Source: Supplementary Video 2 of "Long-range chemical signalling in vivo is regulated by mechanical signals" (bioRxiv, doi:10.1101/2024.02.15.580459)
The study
The authors use developing Xenopus laevis brains to ask how tissue mechanics and chemical guidance cues relate to each other during the growth of retinal axons.

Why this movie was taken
It illustrates 3D traction force microscopy. A hypothalamic explant, from a wild-type stage 37/38 embryo according to the text, was cultured for 24 hours in a soft collagen hydrogel (40 Pa). Grey is confocal reflection signal, shown as maximum intensity projections; no fluorescent marker is mentioned. Three stacks were taken 5 min apart, then Cytochalasin D, which disrupts actin, was added to provide a relaxed reference state and four more stacks were taken. The dashed line marks the tissue boundary and white arrows mark neurites. In a later overlay, small coloured arrows show computed matrix deformation (blue minimum, red maximum, in µm; no numbers printed). No clock is visible in the two frames checked; how the file's 12 frames map to the stacks is unsure. Scale bar length not given in the available caption.

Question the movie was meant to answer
Does the explant mechanically deform the surrounding matrix, and if so, where, in which direction and how strongly?

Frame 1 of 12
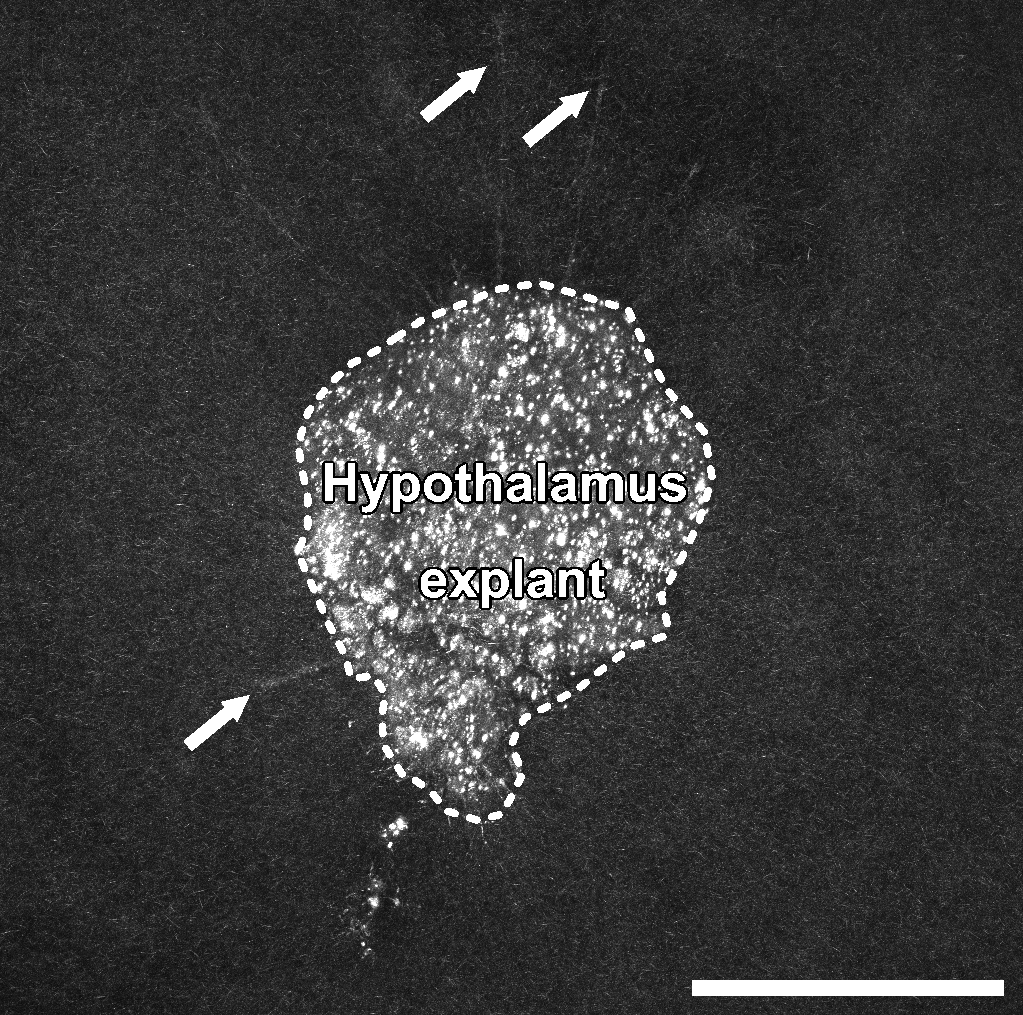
This block of embryonic Xenopus hypothalamus has been held for a day in a very soft (40 Pa) collagen network, so any force its cells exert must pass into the surrounding fibres. In neural and other tissues, actomyosin puts cell cortices under tension, and growth cones pull on whatever they adhere to; linked cells can add these forces together and draw the matrix inward. Contrast here comes from reflected light: collagen appears as a fine fibrous mesh, while the explant's cells are packed with strongly scattering granules, probably yolk platelets that embryonic frog cells still carry, perhaps with some pigment.

The tissue is cohesive, with a broad body and a narrow lobe, and it has extended neurites into the gel: two long, thin ones from one end, another from the flank near the lobe, and several fainter or shorter processes. This outgrowth suggests that the tissue survived culture and engaged the matrix. The bright clusters beyond the lobe are probably shed cells or fragments.

The collagen shows no obvious radial alignment at this scale, but one image cannot reveal tension. The experiment will disrupt actin with Cytochalasin D; if the explant is pulling, the fibres should recoil away from it, and that displacement maps the deformation. This is presumably the state before the drug.

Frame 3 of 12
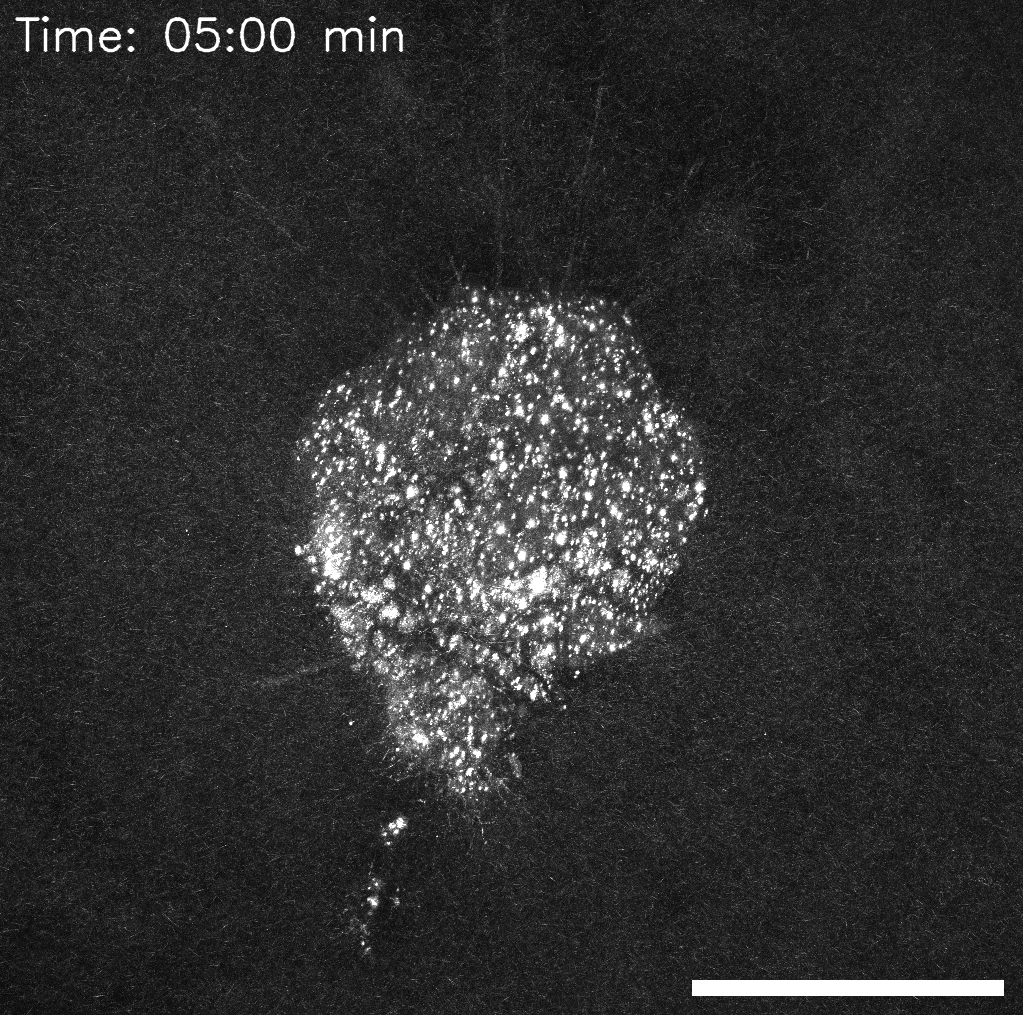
The explant is holding steady: five minutes into the recording, with no drug yet marked, its outline, its granules, the shed cells beyond the lobe and the surrounding collagen have moved by well under one percent of the body's width. Any actomyosin pull is therefore probably close to balance with the elastic resistance of the collagen, after a day in which tissue and gel could settle against each other. Stillness does not mean absence of force, since a sustained contraction and a relaxed tissue would look alike here. It does make this a useful baseline, because a larger shift after the drug could not easily be put down to ongoing growth or drift.

The contacts with the matrix are easier to see now that the outline is gone: thin processes and short spokes leave the end bearing the long neurites, and a short radial fringe surrounds the lobe tip. The fringe could be fine neurites or filopodia, or collagen fibres drawn into line by local pulling; reflection alone cannot separate these.

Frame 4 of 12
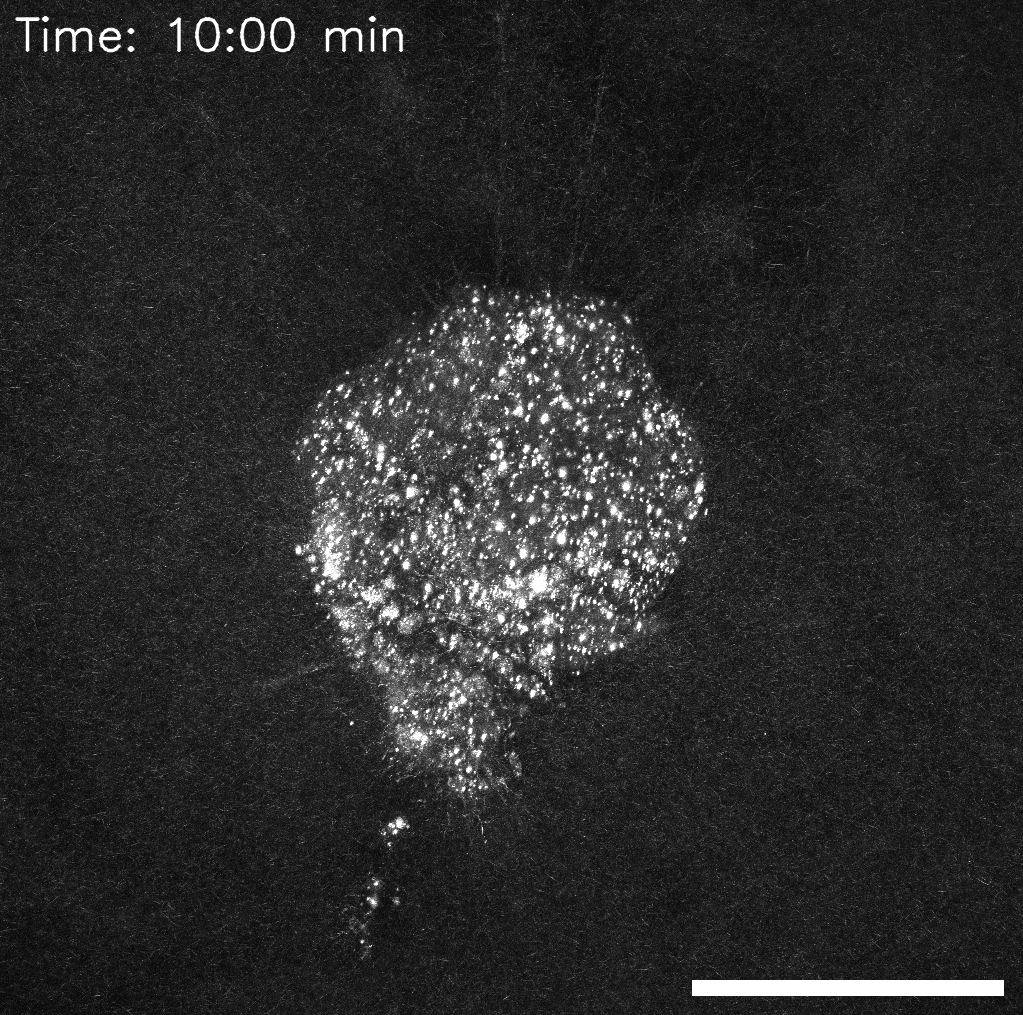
The explant holds its shape for another five minutes, so its pull and the gel's resistance still look close to balanced. The outer margin, the lobe, the shed cells beyond it and the collagen around them keep their positions, and the two long neurites still run along the same straight paths.

The tissue is not frozen, though. Regions stay in register as a whole, but individual granules shift or change brightness throughout the body, without a shared inward or outward direction and without a clear focus at the lobe junction. That would fit small movements of cells and their contents inside a stable whole, although small focus differences could contribute. Several fine processes look fainter, which I would not read as retraction, because the collagen has dimmed too and thin fibres depend on focus and orientation.

No drug is marked yet, so this still belongs to the baseline. Tissue-scale tension remains untested until actin is disrupted.

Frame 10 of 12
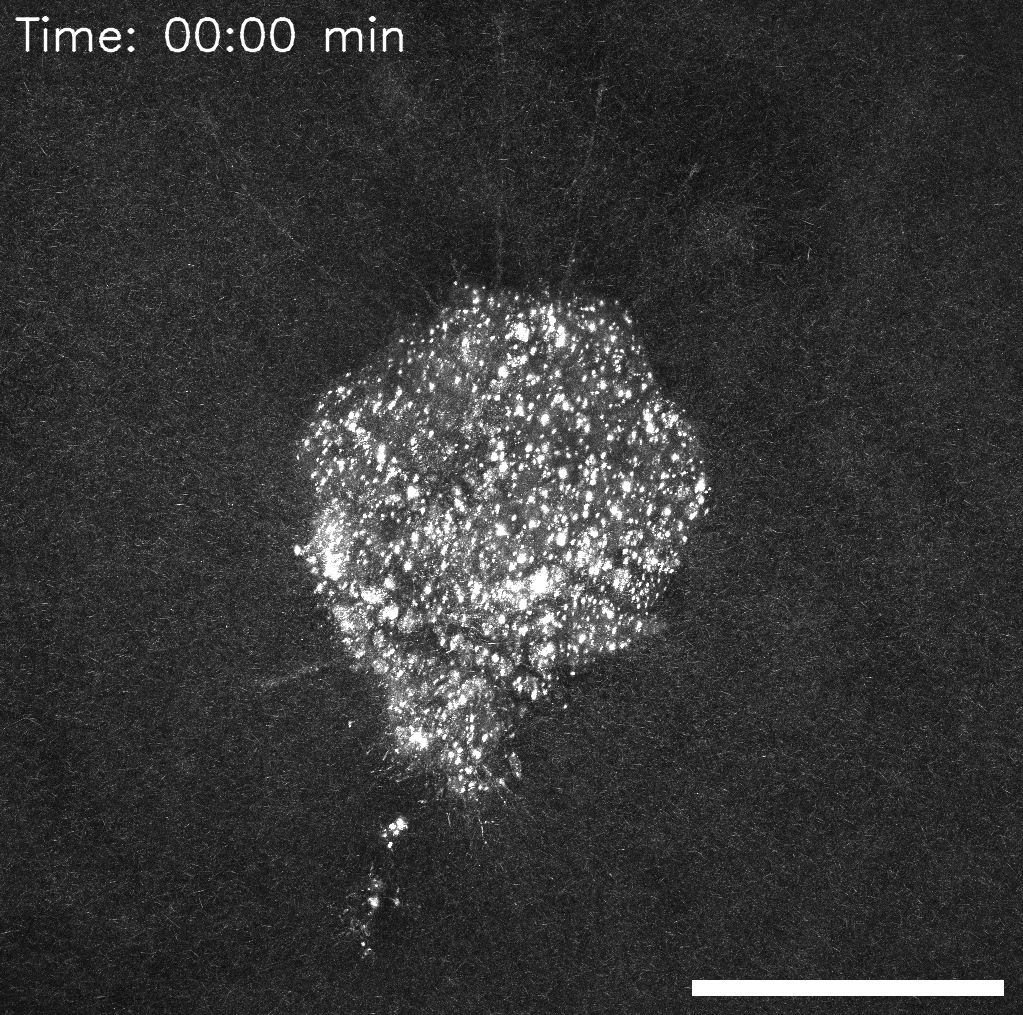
The explant loses its grip on the collagen in this stretch. At 15 min, still without drug, tissue and gel sit where they began. Cytochalasin D is marked from 20 min, yet almost nothing moves in that stack. At 25 min the gel beside the neurite-bearing flank and below the lobe starts to creep outward, just above the baseline scatter. By 30 min the recoil is clear, and by 35 min it has grown further: the gel below the lobe has moved out by about 2% of the body's width and the lobe tip by about 4%. Most of the movement falls between 25 and 35 min, and it has not visibly levelled off. A delay of several minutes fits a drug that must diffuse in and let actin turn over before elastic collagen pulls the tissue open.

The thin processes lose tension as well. The short spokes beside the long neurites shorten and are gone by 30 to 35 min, as expected if actin supports them. The flank neurite turns from nearly straight to kinked, and one long neurite bends at its base, so both probably went slack. The more distant shed cells fade almost completely while the near ones stay bright; they may have moved out of the imaged depth or broken up.

The last image returns to 00:00, so the contracted outline is the starting state shown again and not recovery from the drug.

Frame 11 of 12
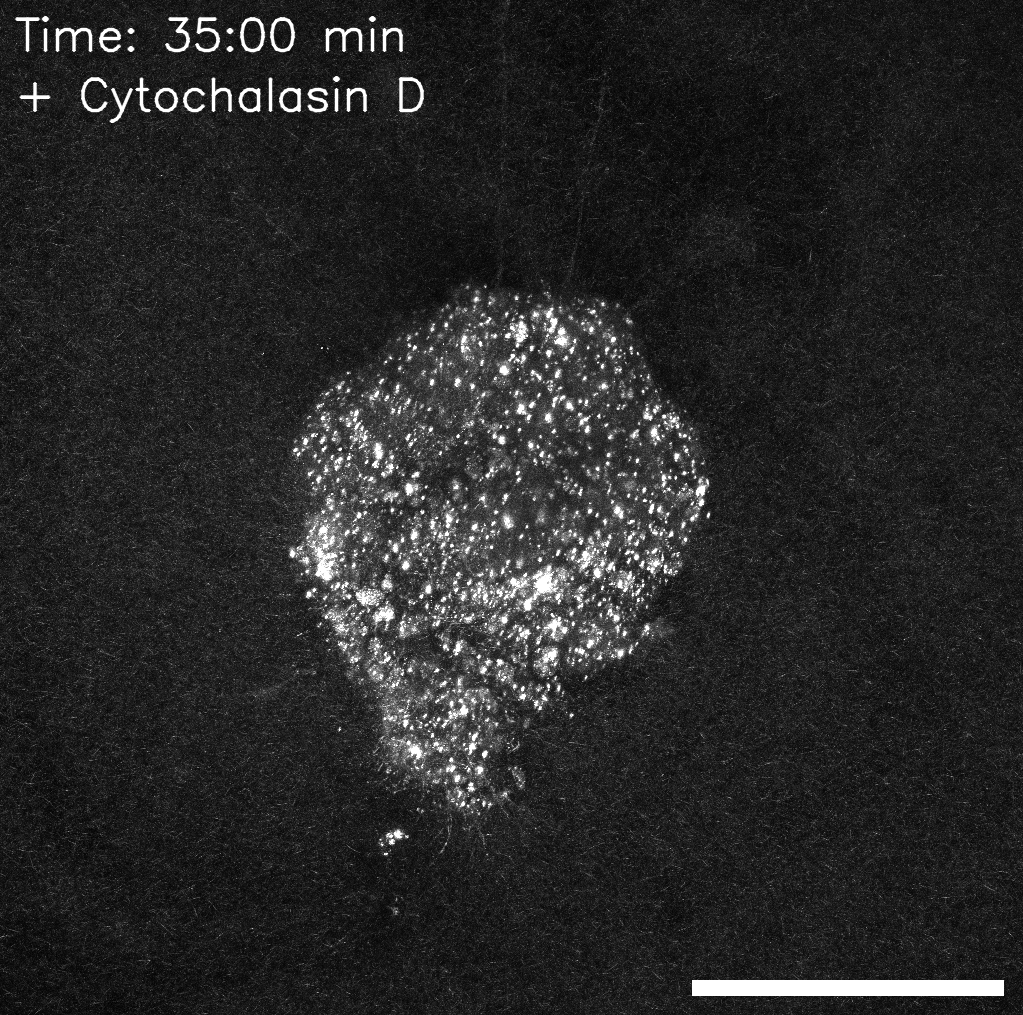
The explant is seen before and after losing its actomyosin pull, and the stretched collagen has sprung back. Cytochalasin D caps actin filament ends and blocks their growth, so the cells can no longer hold the matrix under tension. Between 0 and 35 min the lobe tip has moved outward by about 4% of the body's width and the nearest shed cells by about 2.5%, with a small speck beside the lobe also pushed away from the tissue. The collagen itself fans outward around the lobe and along the neurite-bearing flank, so the movement is in the matrix and not only in the tissue edge. That flank and the shoulder on the other side of the lobe bulge by about 2%, while the rest of the opposite flank and the end bearing the long neurites barely move. A rigid shift of the whole field cannot produce this fan. The explant was therefore pulling inward, most strongly around the lobe.

The tissue stays cohesive and the two long neurites persist, as expected if microtubules support their shafts; in Xenopus retinal growth cones a low dose of this drug disrupts actin and spares microtubules (PMC4350973). The centre of the body has lost some bright granules and the remaining ones no longer match well, which could reflect cell rearrangement or a change of depth as the tissue relaxes.

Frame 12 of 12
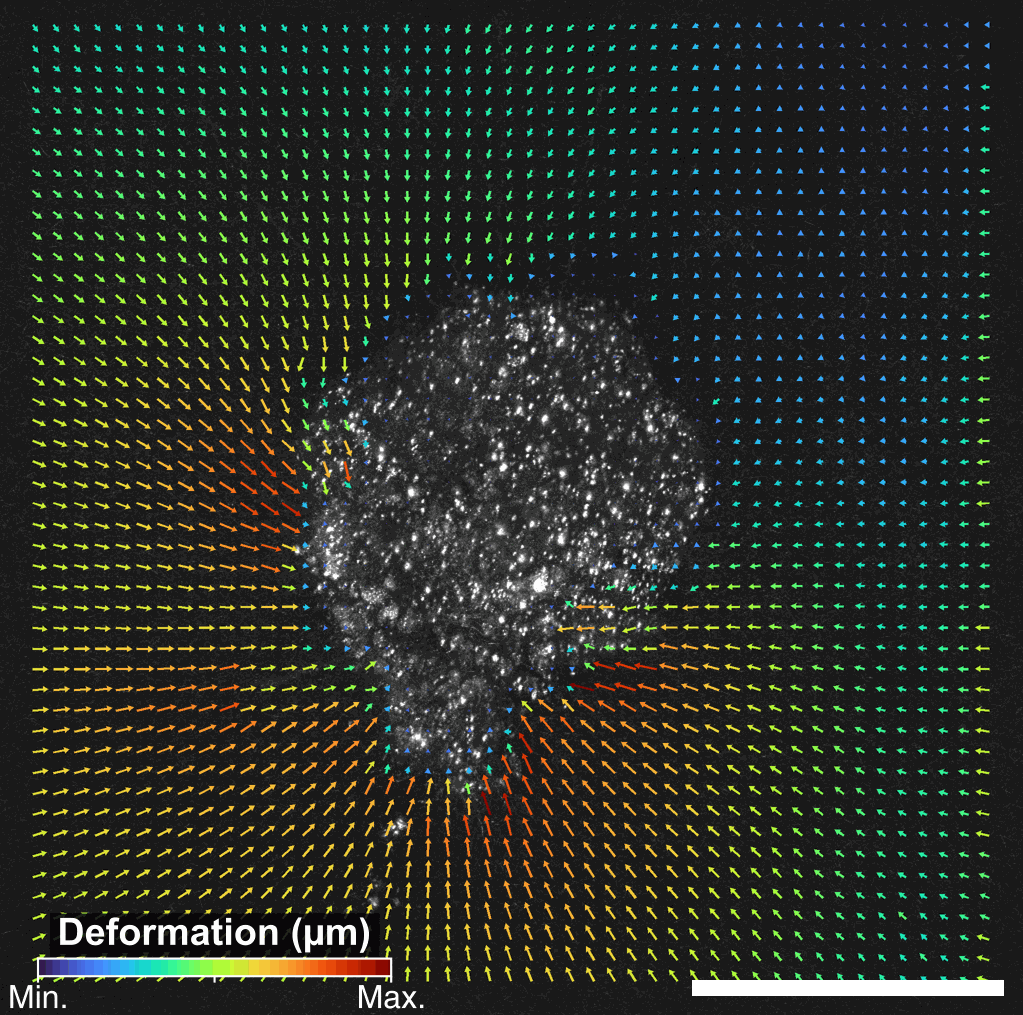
The explant was pulling the collagen toward itself, and the computed map shows this directly. The tissue lies in its zero-minute positions, with lobe and shed cells drawn in, so the arrows are laid over a pre-drug image and this is not recovery from Cytochalasin D.

Arrows converge from almost every side, the reverse of the outward recoil after the drug, which supports tissue-wide contraction. Deformation peaks around the lobe, especially in the notch where it joins the body, and along the body flank on the side of the single neurite. The notch may rank high because two surfaces pull on the same gel. The region between the long neurites and the opposite flank is nearly quiet, though residual drift could exaggerate the asymmetry. No hotspot follows the two long neurites. The flank neurite's outer end borders a warmer patch, but the values drop abruptly along its shaft whereas the collagen there recoiled smoothly, so I would not credit the growth cone. Body and lobe probably dominate.

Displacement remains appreciable at much of the field edge, fitting long-range transmission through fibrous collagen, where fibre stiffening under load slows the decay with distance (PMC7192581). Patchy arrows inside the tissue probably don't track the gel reliably, and without printed values or gel mechanics, deformation isn't yet force.

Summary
The hypothalamic explant behaves as a cohesive contractile body. Its cells probably pull through actomyosin, and their adhesions pass this tension into the soft collagen. In the stacks without drug label (0, 5, 10 and 15 min; the caption counts three), margin, lobe, shed cells and gel stayed almost still while individual granules changed locally. This fits a pull balanced by the gel's elastic resistance after a day in culture.

Cytochalasin D is marked from 20 min. That stack shows no clear change; outward creep begins by 25 min, is obvious at 30 min and is still growing at 35 min. By then the lobe tip had moved out by about 4% of the body's width and the gel below it by about 2%. The body flank bearing the single neurite and the shoulder across from it bulged, while the rest of the opposite flank and the end bearing the long neurites barely moved. Short spokes at that end disappeared, the flank neurite kinked, and both long neurites remained, as expected if microtubules hold their shafts.

The 0 and 35 min images are then repeated for comparison, and the arrows are drawn over the 0 min image, so neither indicates recovery from the drug. The map shows matrix drawn toward the explant, most strongly around the lobe and one flank.

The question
The movie answers the question partly. The explant does deform its matrix, and mainly inward: the collagen fans outward after actin disruption, and the map shows the converging displacement. Deformation is greatest in the notch between lobe and body, at the lobe tip and along the flank on the side of the single neurite. It is weakest between the long neurites and the opposite flank, and remains appreciable at much of the field edge.

"How strongly" stays open. The deformation scale has no numbers, the map shows a flat projection, and converting deformation to force needs gel mechanics. The 35 min state may also be incompletely relaxed, since recoil had not levelled off; work on single cells in collagen waited 30 min after this drug (PMC7192581). The movie has no vehicle control, but the stable baseline and the delayed, fan-shaped recoil argue against drift. In another explant filmed with no drug marked (Movie S1), fibres at the tissue edge shifted by about 2 µm and came back within 55 min, unlike the one-way recoil here.

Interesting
Slack neurites may mean that neurites carry tension between tissue and gel. The flank neurite went from nearly straight to kinked, and one long neurite bent at its base, as the gel relaxed. Confidence is moderate for the shape change and low for its cause, since compression by the recoiling gel would also buckle them. Cutting one neurite by laser while tracking the collagen would separate these.

The fringe around the lobe tip survives Cytochalasin D, with at least one strand curved at 35 min, whereas the short spokes at the other end vanish. The spokes may be actin-based, and the fringe neurites or aligned, slackened collagen. Confidence is moderate for the difference and low for the identities, because focus can hide thin processes. Tubulin, actin and membrane labels alongside reflection would tell them apart.

The lobe side deforms the gel far more than the quiet region opposite. Contractility or adhesion may differ between regions, or lobe geometry may concentrate strain. Confidence is moderate for the asymmetry and low for its cause. Phospho-myosin and integrin staining, repeated in explants of known orientation and trimmed shape, would help.

